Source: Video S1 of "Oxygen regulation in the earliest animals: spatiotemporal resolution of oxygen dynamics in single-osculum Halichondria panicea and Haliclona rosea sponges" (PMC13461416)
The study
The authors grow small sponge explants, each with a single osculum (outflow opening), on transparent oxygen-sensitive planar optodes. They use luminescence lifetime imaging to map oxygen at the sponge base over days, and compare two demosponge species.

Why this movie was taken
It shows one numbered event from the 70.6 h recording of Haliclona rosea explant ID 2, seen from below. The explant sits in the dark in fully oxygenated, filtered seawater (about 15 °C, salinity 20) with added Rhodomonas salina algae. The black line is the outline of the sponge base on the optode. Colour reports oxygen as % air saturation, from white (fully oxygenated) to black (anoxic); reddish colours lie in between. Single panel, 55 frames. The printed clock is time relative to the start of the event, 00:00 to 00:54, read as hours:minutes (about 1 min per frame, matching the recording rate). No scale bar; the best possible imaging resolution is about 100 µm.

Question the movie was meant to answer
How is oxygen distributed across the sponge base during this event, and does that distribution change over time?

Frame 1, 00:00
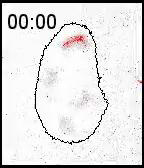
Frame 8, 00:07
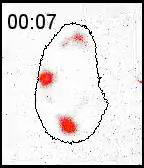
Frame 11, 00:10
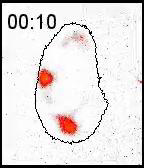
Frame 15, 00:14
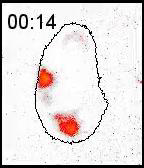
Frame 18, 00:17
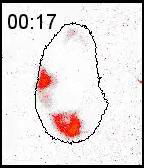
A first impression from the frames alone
Three separate oxygen deficits shift around the base in the same rotational sense. In the frames, the deficit at the band end moves toward the flank, the flank deficit moves toward the opposite end, and the core at that end moves away from the flank. All are anticlockwise as viewed from below. Recovery on the trailing side accounts for much of the shift, but new tissue also loses oxygen ahead. Passive diffusion would shrink or blur the patches and would not give them a shared direction. My inference is a slow travelling closure of canals or arrest of choanocyte chambers, passed between tissue territories in a nerveless animal. The authors' caption describes a rotating spiral, but no full turn is seen here, so sequential failure of three independent territories remains possible.

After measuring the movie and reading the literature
Low-oxygen patches creep around a sponge's base
In one event in one sponge explant, two low-oxygen patches slid anticlockwise along the base and a third faded and re-formed further round the same way; the authors had already described this event as a rotating wave, though the movie shows only short separate arcs and no complete turn.

The cause was not tested: no flow, canal width or contraction was recorded. The one test of a joined wave that could be run came out against it.

A sponge keeps its tissue oxygenated by pumping water through canals, so a local fall in oxygen most simply means a local fall in flow. In this event such falls appear in three parts of the base of one Haliclona rosea explant, and the first reader saw all three shift the same way round.

Two of the three do. The flank patch travels from about 164° to 218°, and the patch at the opposite end from 266° to about 293°, at every threshold tried. In these two, tissue depleted early and tissue depleted late hardly overlap, so oxygen falls ahead while it recovers behind. The top region is different: its first band fades almost in place, drifting 0 to 3° clockwise, and a second spot forms some minutes later and moves 9 to 12° anticlockwise. The sense does not depend on the chosen centre, and drift and noise are negligible.

A single rotating wave is poorly supported. The patches start almost together, advance at different rates, never join and complete no turn; onset time pooled over the base barely follows angle (rho 0.21). Separate short arcs describe the movie better than a regular spiral. Two patches share a sense by chance half the time, three a quarter.

In both other movies of this explant patches travel again, but neither shares the anticlockwise sense. In event 15, 4 of 4 tracks are clockwise (4 of 5 at the lowest threshold); in event 5 the flank goes clockwise and the rest is mixed. By the first reader's own criterion direction is not constant between events, though the common sense within event 15 argues that neighbours are sometimes coordinated.

A slow travelling loss of ventilation remains the best explanation, as inference. At about 100 µm per pixel the patches move 1-3 µm/s, slower than the 41 µm/s and 50-80 µm/s measured for sponge contraction waves elsewhere, though the slowest reported is 6 µm/s. A lasting closure passed slowly on, or a lagging oxygen trace of a faster signal, would both fit.

The paper already reports the finding: the caption names an anticlockwise rotating spiral, and the text gives both directions, multiple waves and local mobile loss of ventilation. Its one-transect plot cannot show rotation, and no speed is given. What is added is modest: tracks, a speed, and doubt about the word spiral for this event, from one animal and three events.

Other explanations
1. Separate territories failing independently, with a shared sense by chance: about 25%. For: near-simultaneous starts, different rates, no joining gradient; two continuous patches share a sense by chance 1 time in 2, three 1 in 4. Against: onset and offset ramps within the flank and end patches; 4 of 4 tracks share the opposite sense in event 15.
2. One true rotating spiral or multi-arm wave, as captioned: about 8%. For: shared sense, spacing near 85-100°. Against: no tip, no joined arm, no full turn, pooled rho 0.21.
3. Changed flow paths, or movement of tissue, cells or debris over the optode: about 6%. The paper leaves cell migration and tissue remodelling open. The outline is a fixed overlay, so it cannot exclude internal movement.
4. Passive diffusion alone, drift or display artefact: about 1%. Diffusion over 35 min reaches about 3 mm (my estimate), which would blur rather than move compact patches; noise outside is small.

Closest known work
PMC13461416 (opened, the source and nearest): same event, same sense, same general explanation. Left over: per-patch tracks, a speed, and evidence against one joined spiral in this movie.
PMC9473484 (opened): Aplysina contraction waves with local ostia closure, 41 ± 13 (6-107) µm/s for 20-50 min; similar duration, faster, no oxygen measured.
PMC11883242 (opened, passages): Ephydatia contractions travelling wave-like from one end, ATP and glutamate; no oxygen, no several local patches.
PMC1502136 and PMC9287330 (not opened, abstract starts only): Tethya rhythmic contractions; Ephydatia contractile module.
Kumala et al. 2021 (H. panicea oxygen imaging), cited by the source, did not surface and was not read.

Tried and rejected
Single phase gradient around the base: not found (rho 0.21; kymograph). Three continuous anticlockwise patches: only 2 of 3 survive linking. Fixed handedness: rejected by 2 of 2 other movies. Shift by trailing recovery alone: rejected for flank and end. Drift, noise, choice of centre: rejected. My earlier figure of 5-13 px between flank start sites is withdrawn: 6 and 17 px. Local oxygen waves in another sponge: none found in 10 searches of open papers.

